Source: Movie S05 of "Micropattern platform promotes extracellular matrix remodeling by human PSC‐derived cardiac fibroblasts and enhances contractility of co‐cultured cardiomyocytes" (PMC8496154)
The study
The authors grow human iPSC-derived cardiomyocytes and cardiac fibroblasts (both from line DF19-9-11T) on soft 10 kPa PDMS printed with extracellular matrix (Matrigel) in a 15° chevron pattern of 30 µm lanes and bridges. They study matrix, cell behaviour and cardiomyocyte function with and without fibroblasts.

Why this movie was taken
It is part of the live imaging of fibroblasts in co-culture, at a cardiomyocyte:fibroblast ratio of 100:10. Fibroblasts were stained with the dye DiI (red) before seeding; cardiomyocytes are unlabelled. Red is overlaid on a grey transmitted-light image of all cells. The field appears to be a region where cells have merged across neighbouring lanes. Single panel. Co-culture time-lapses were followed for 13 h; the interval is not stated and no clock is printed. Whether fibroblasts were added on Day 0 or Day 4, and the culture day filmed, are not stated. Scale bar 100 µm.

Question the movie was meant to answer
How do the labelled fibroblasts behave over time in this part of the co-culture, and do they change position?

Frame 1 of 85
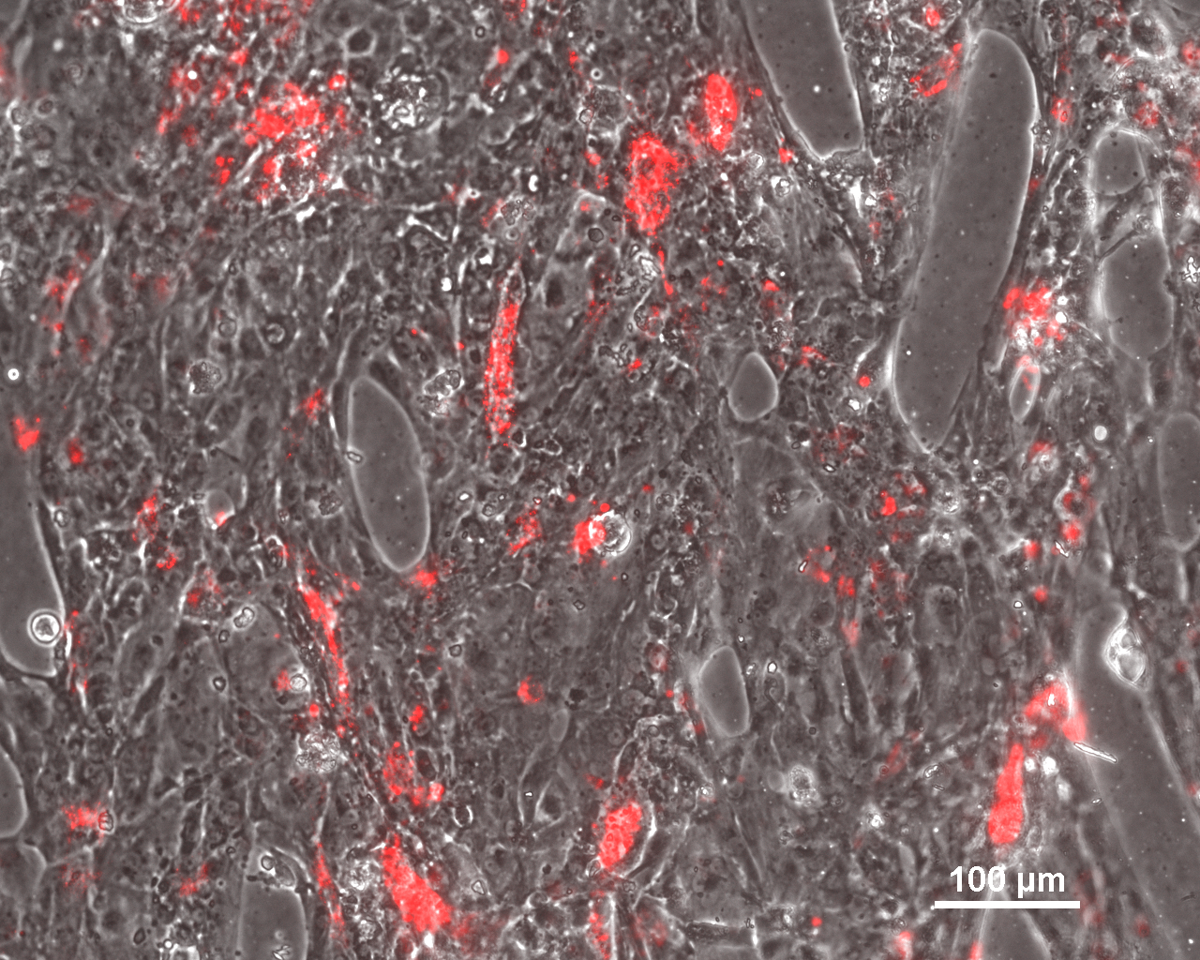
The system is a young engineered heart sheet in which cardiomyocytes form the contractile tissue and a minority of cardiac fibroblasts, seeded at one per ten, share the same matrix. Cardiomyocytes grip printed Matrigel through integrins, couple to one another and pull on the soft 10 kPa PDMS as they beat. Fibroblasts are normally the more motile partner, crawling by protrusion and traction while depositing and remodelling matrix. The movie asks whether they travel or stay put once embedded among myocytes.

Here the cells have outgrown their 30 µm lanes and fused into a nearly continuous layer, leaving only smooth-edged, elongated islands of bare substrate, whose rims are probably held under tension by the surrounding cells. The DiI-labelled fibroblasts are scattered through this layer. Some are spindle-shaped, such as one roughly 100 µm long lying near the long axis of the neighbouring gaps, which suggests they still read the pattern's direction; others are compact or clustered. DiI is a membrane dye that cells internalise, which fits the granular signal within cell bodies. The many small specks could be fragments, thin processes or dye taken up by neighbours, so only the larger, cell-shaped signals are safe to follow as fibroblasts. One frame cannot show beating or migration.

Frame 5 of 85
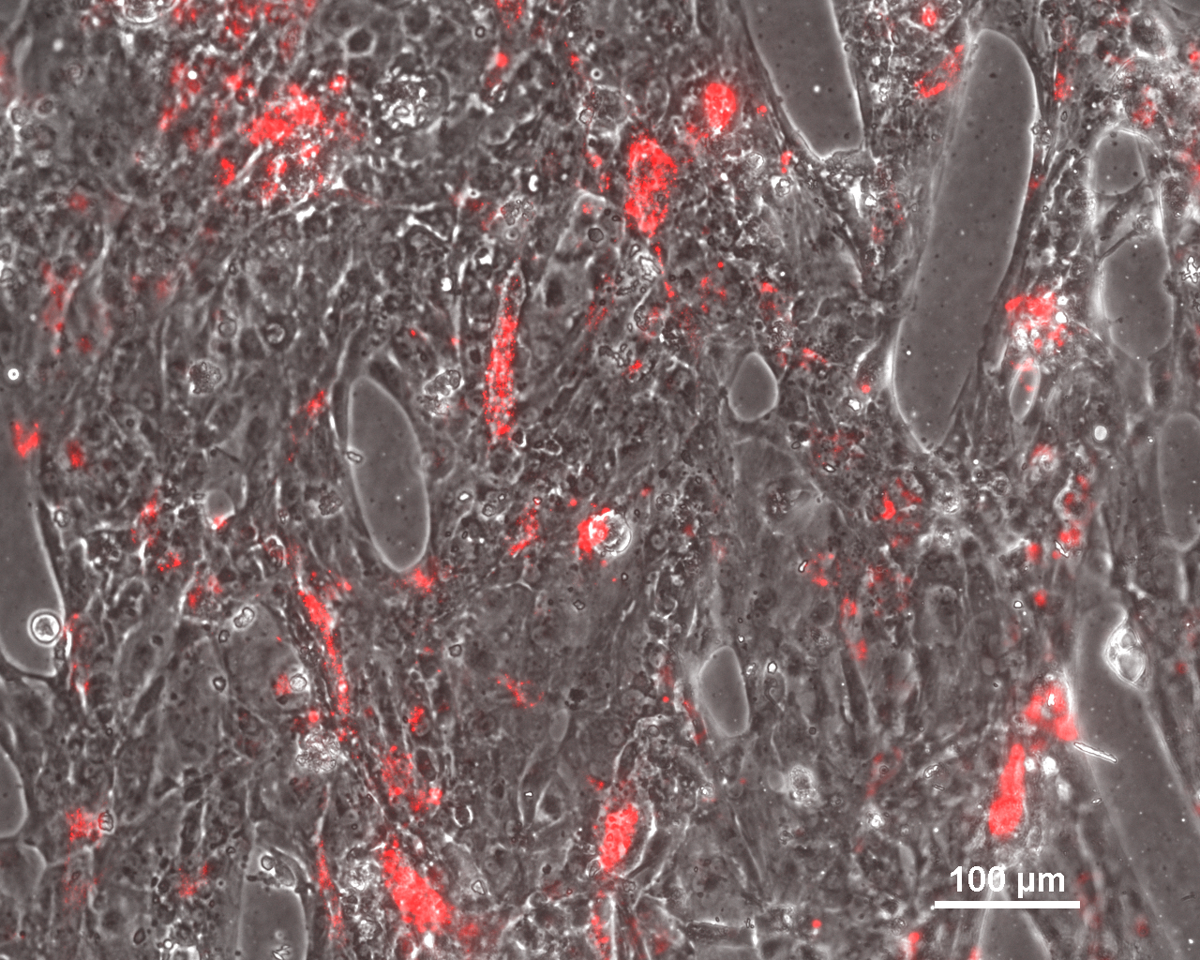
The fibroblasts are reshaping themselves without leaving their places. If the 85 frames span the full 13 h, this interval is only about 40 minutes, enough for a free fibroblast to extend and retract processes and perhaps crawl a short way. Here the larger labelled cells, including the long spindle, keep their positions in the field. The changes are local: the elongated fibroblast near the upper gap draws in to a shorter, rounder body, while a small compact signal in the middle of the lower sheet spreads into an irregular, drawn-out shape. Actomyosin contraction and actin-driven protrusion probably underlie these opposite changes, although tilting or a slight focus shift could contribute, since some signals also look more granular.

Only the DiI signal is live, because the transmitted-light picture is one still repeated in every frame. The unlabelled cardiomyocytes and the gaps therefore cannot be followed, and the movie cannot say whether the layer closes over bare substrate, tears or beats. Crowding and adhesion to neighbours may be holding the fibroblasts back, but this interval is too short to call them immobile.

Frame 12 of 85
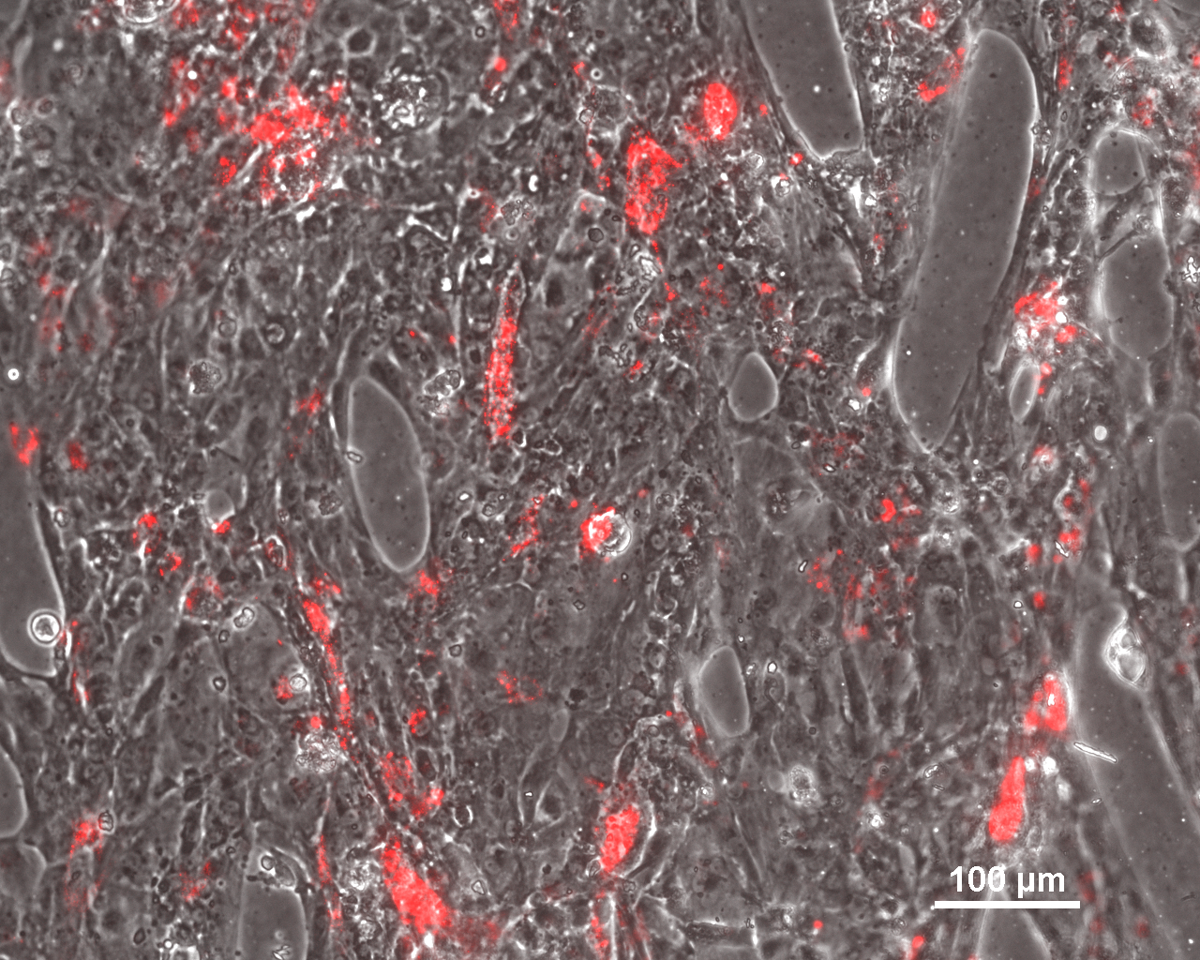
Over this interval, roughly an hour if the movie spans the full 13 h, the fibroblasts remain active but mostly stay in place. The long spindle and the large labelled bodies keep their positions in the field, although single fibroblasts crawling on an open flat surface have been measured at about 28 µm per hour (PMC4361054) and would have visibly shifted.

Activity is concentrated in cell margins and small DiI-positive structures. The fibroblast beside the large lower gap draws in its edge on the gap side, probably by actomyosin retraction. Signal lying over the tiny oval gap gathers into two compact bodies about 10 µm to one side, and a thin labelled process near another small gap slips about 10–20 µm along the tissue. In the central sheet, faint granules regroup gradually, which could be DiI-filled endosomes moving within a cell, or thin processes remodelling.

Neighbouring labelled structures change independently of one another, so this is local cell activity rather than drift of the whole layer. Adhesion and crowding remain plausible restraints, but are not tested here.

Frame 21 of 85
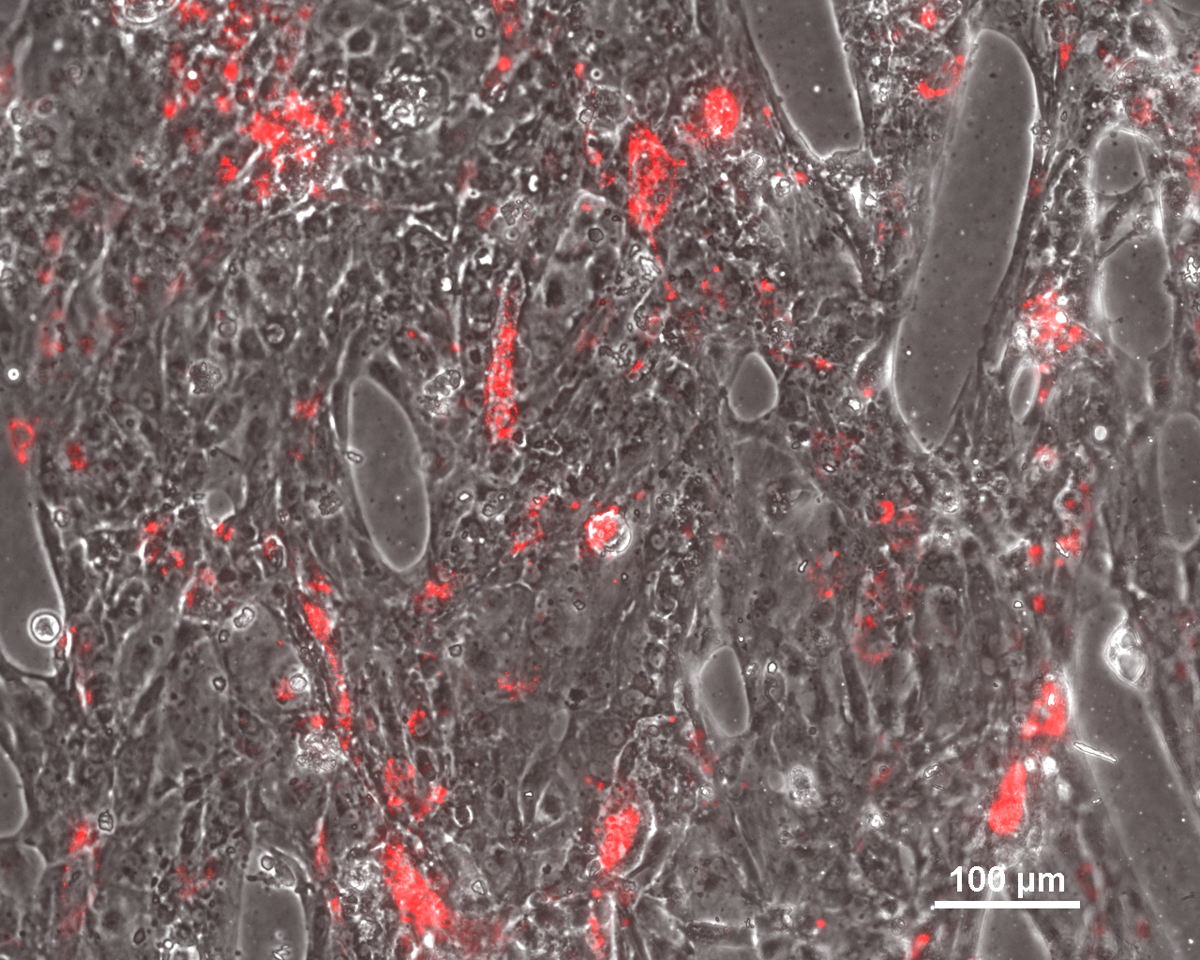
The fibroblasts are still rearranging internally and at their edges while most bright bodies stay anchored, but at least one is starting to travel. About a quarter of the movie has now passed, roughly three hours if it spans the full 13 h, and the long spindle, the lower cell of the pair beside the lower right-hand gap and the large lower bodies have moved little.

Near the lower left edge, a DiI-labelled cell with a rounded dye-poor centre stretches along the lane axis: its faint far margin advances about 20 µm while its bright cap follows by only a few micrometres. This looks like protrusion ahead of a lagging rear. In the lower right of the central sheet, a small ring-shaped cell also shifts its lower edge about 15 µm along the lane, mostly late in the interval.

Within the spindle, the DiI granules shift gradually and come to outline a rounded, dye-poor zone near its lower end. A labelled cell at the left gap changes from a filled shape to a ring. Dye-loaded endosomes gathering around the nucleus could produce both patterns, though cell flattening or a focus change could too. The upper-left cluster becomes more compact, and some small signals shift about 5–15 µm, consistent with process remodelling or vesicle transport.

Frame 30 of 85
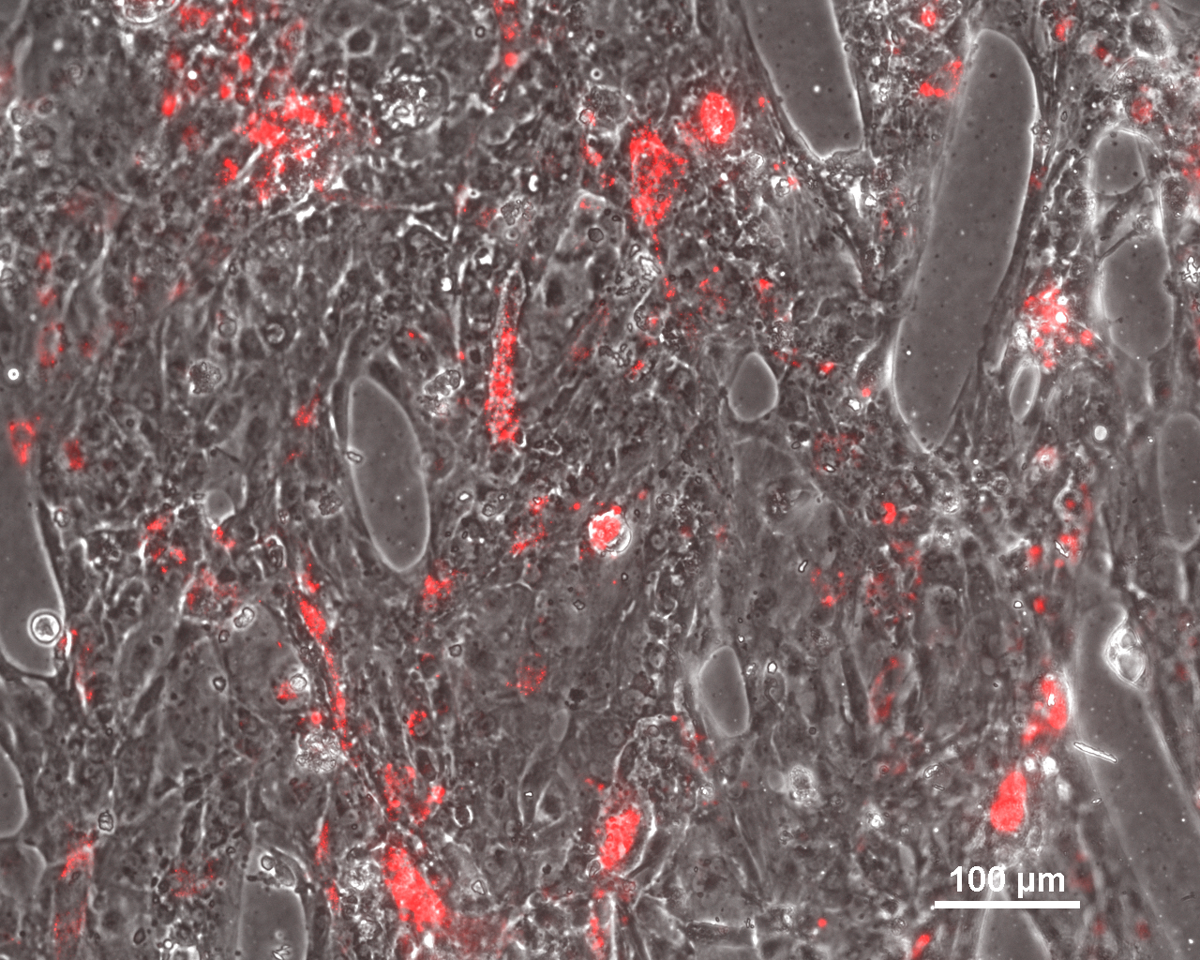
The fibroblasts are splitting into two behaviours: most large, strongly labelled bodies stay anchored, while some cells slide along the tissue. The spindle, the lower cell of the pair beside the lower right-hand gap and the bright lower bodies hold position, so their confinement now extends to over a third of the movie.

In the lower right of the central sheet, the ring-shaped DiI-labelled cell slides about 35 µm along the lane axis, both ends advancing step by step while the dye keeps outlining the same dye-poor centre. It is probably a fibroblast creeping between myocytes with dye-loaded vesicles around its nucleus. If the movie spans 13 h, this is roughly 25 µm per hour, so being embedded does not by itself prevent crawling.

Near the lower left edge, the bright cap of the stretched cell now follows its advanced margin by about 15 µm, as expected when a rear catches up after protrusion. Another dim patch in the central sheet gathers into a rounder shape and shifts about 10 µm, and the slender strand below the oval gap extends slightly at its upper end.

The dye-poor zone in the spindle is now less distinct, which weakens the reading of granules gathered around a nucleus.

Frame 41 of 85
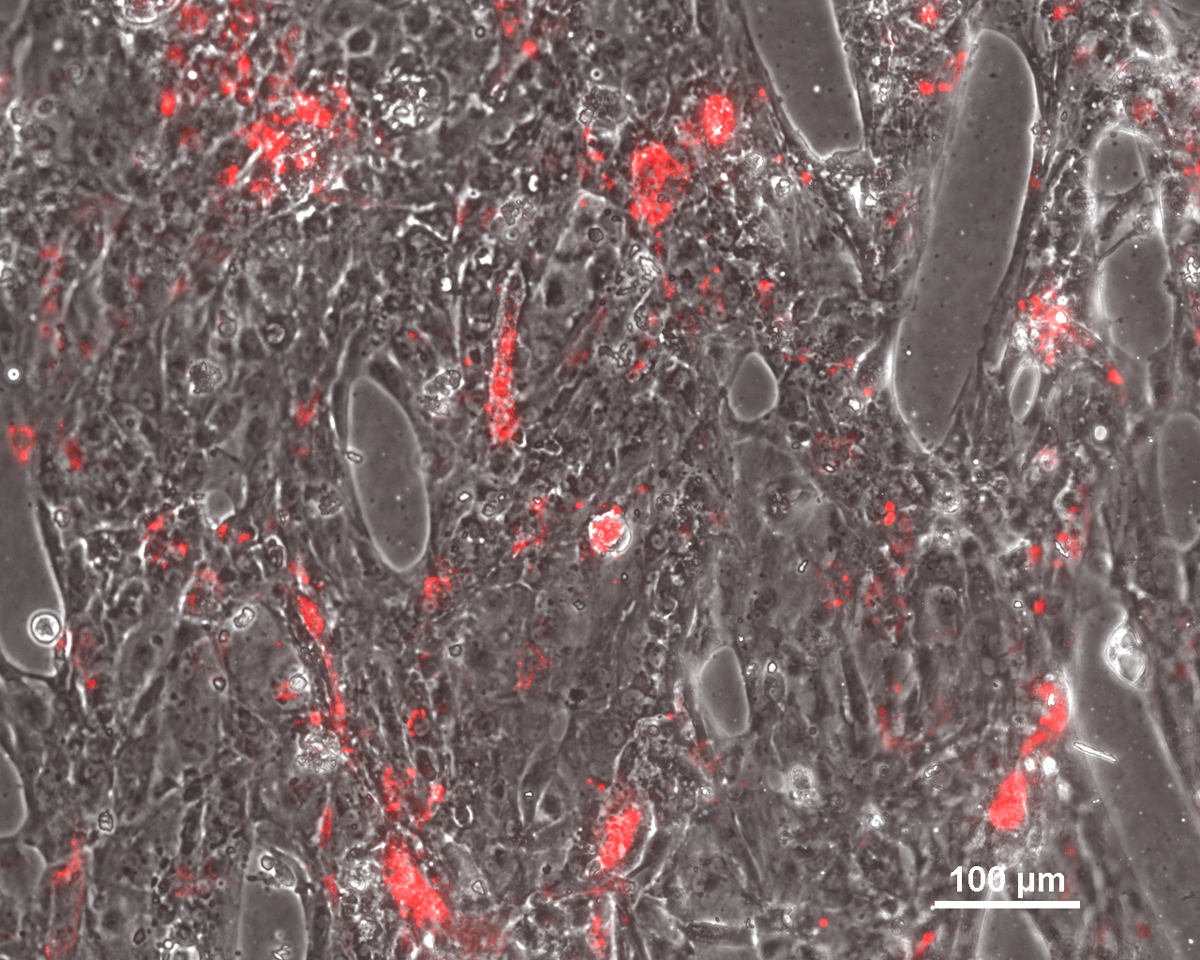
A small DiI-labelled cell leaves the cluster beside the long upper right-hand gap, nearly halfway through the movie. A bright lobe at the cluster's edge, with a faint process reaching ahead of it, pinches off and travels about 30 µm along that process in the second half of the interval, roughly an hour if the movie spans 13 h. The process leading and the dense body following make a crawling cell more likely than a drifting fragment, though its small size leaves this open.

The ring-shaped cell in the lower right of the central sheet slides nearly 20 µm further along the lane early on, then holds. Its ring opens on one side as a second faint labelled cell comes to lie beside its lower end.

Other fibroblasts remodel in place. In the pair beside the lower right-hand gap, the upper cell's broad body narrows into a curved strand reaching toward its partner, which stays put; it is probably retracting its flank while remaining attached at its ends. The large fibroblast near the upper gap draws its upper margin in by about 15 µm while its thin lower tail persists as a beaded strand. The spindle holds its ends. These separate directions and speeds show individual cell movements, not bulk movement of the sheet.

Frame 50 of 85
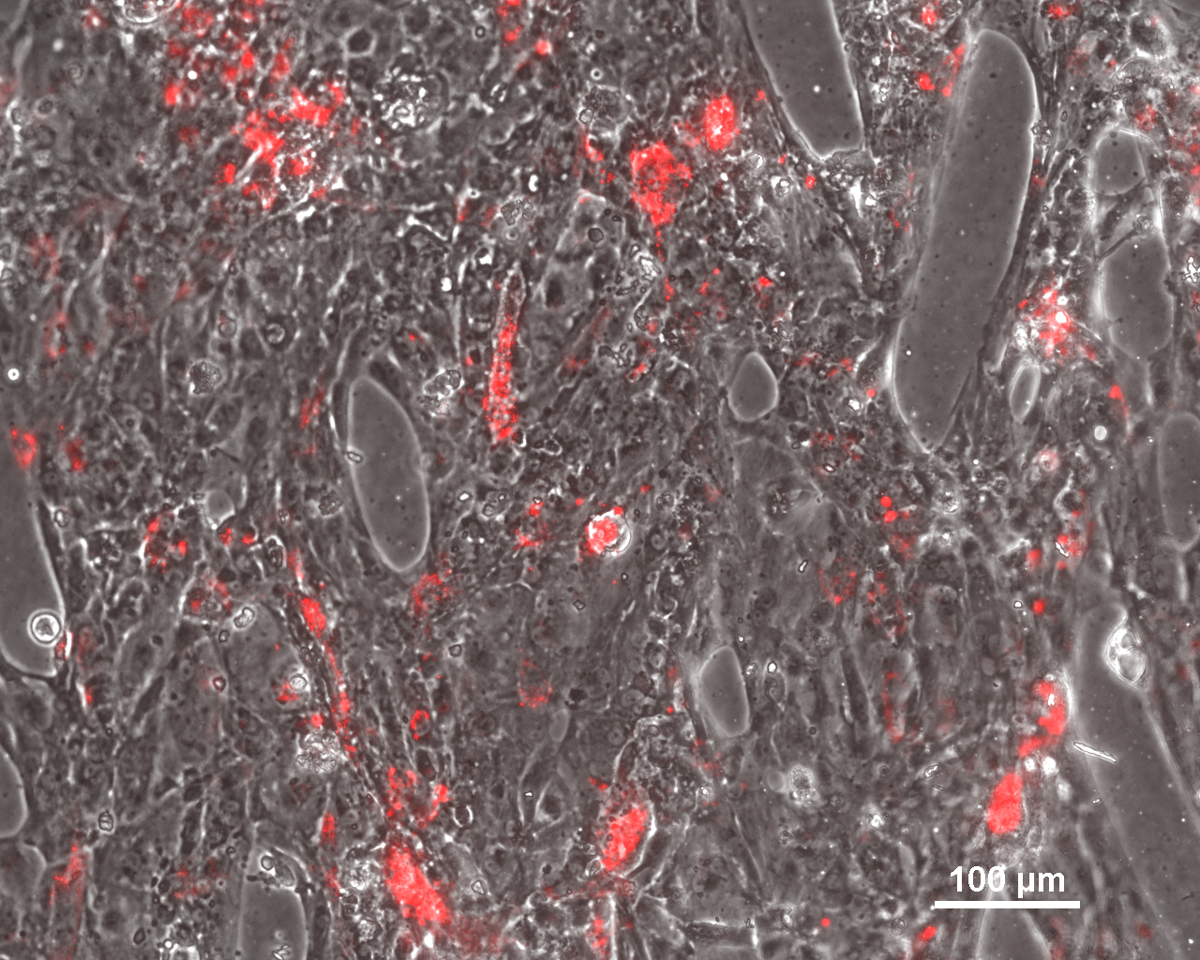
The fibroblasts keep to the same split: the brightest cells remodel in place while smaller or fainter ones move. The cell that left the right-hand cluster moves about 10 µm further away, so its separation was not a brief excursion. In the upper central sheet, between two small gaps, a faint granular cell shifts about 15 µm along the lane axis. The ring-shaped cell in the lower right of the central sheet stops its advance and stays elongated near its new position, backing up by only about 5 µm.

In a dim cell of the central sheet below the oval gap, an irregular cluster of DiI granules first resolves into a ring, then opens into a cup with most granules at the lower end, about 10–15 µm from the start. Vesicles redistributing around a nucleus could produce this, perhaps with slow creeping of the cell body; the dim outline cannot separate them. A second cluster, just under the oval gap, gradually opens from a compact patch into a similar ring, which favours redistribution.

The fibroblast near the upper gap becomes more angular while its thin lower tail stays out, and the spindle still holds both ends.

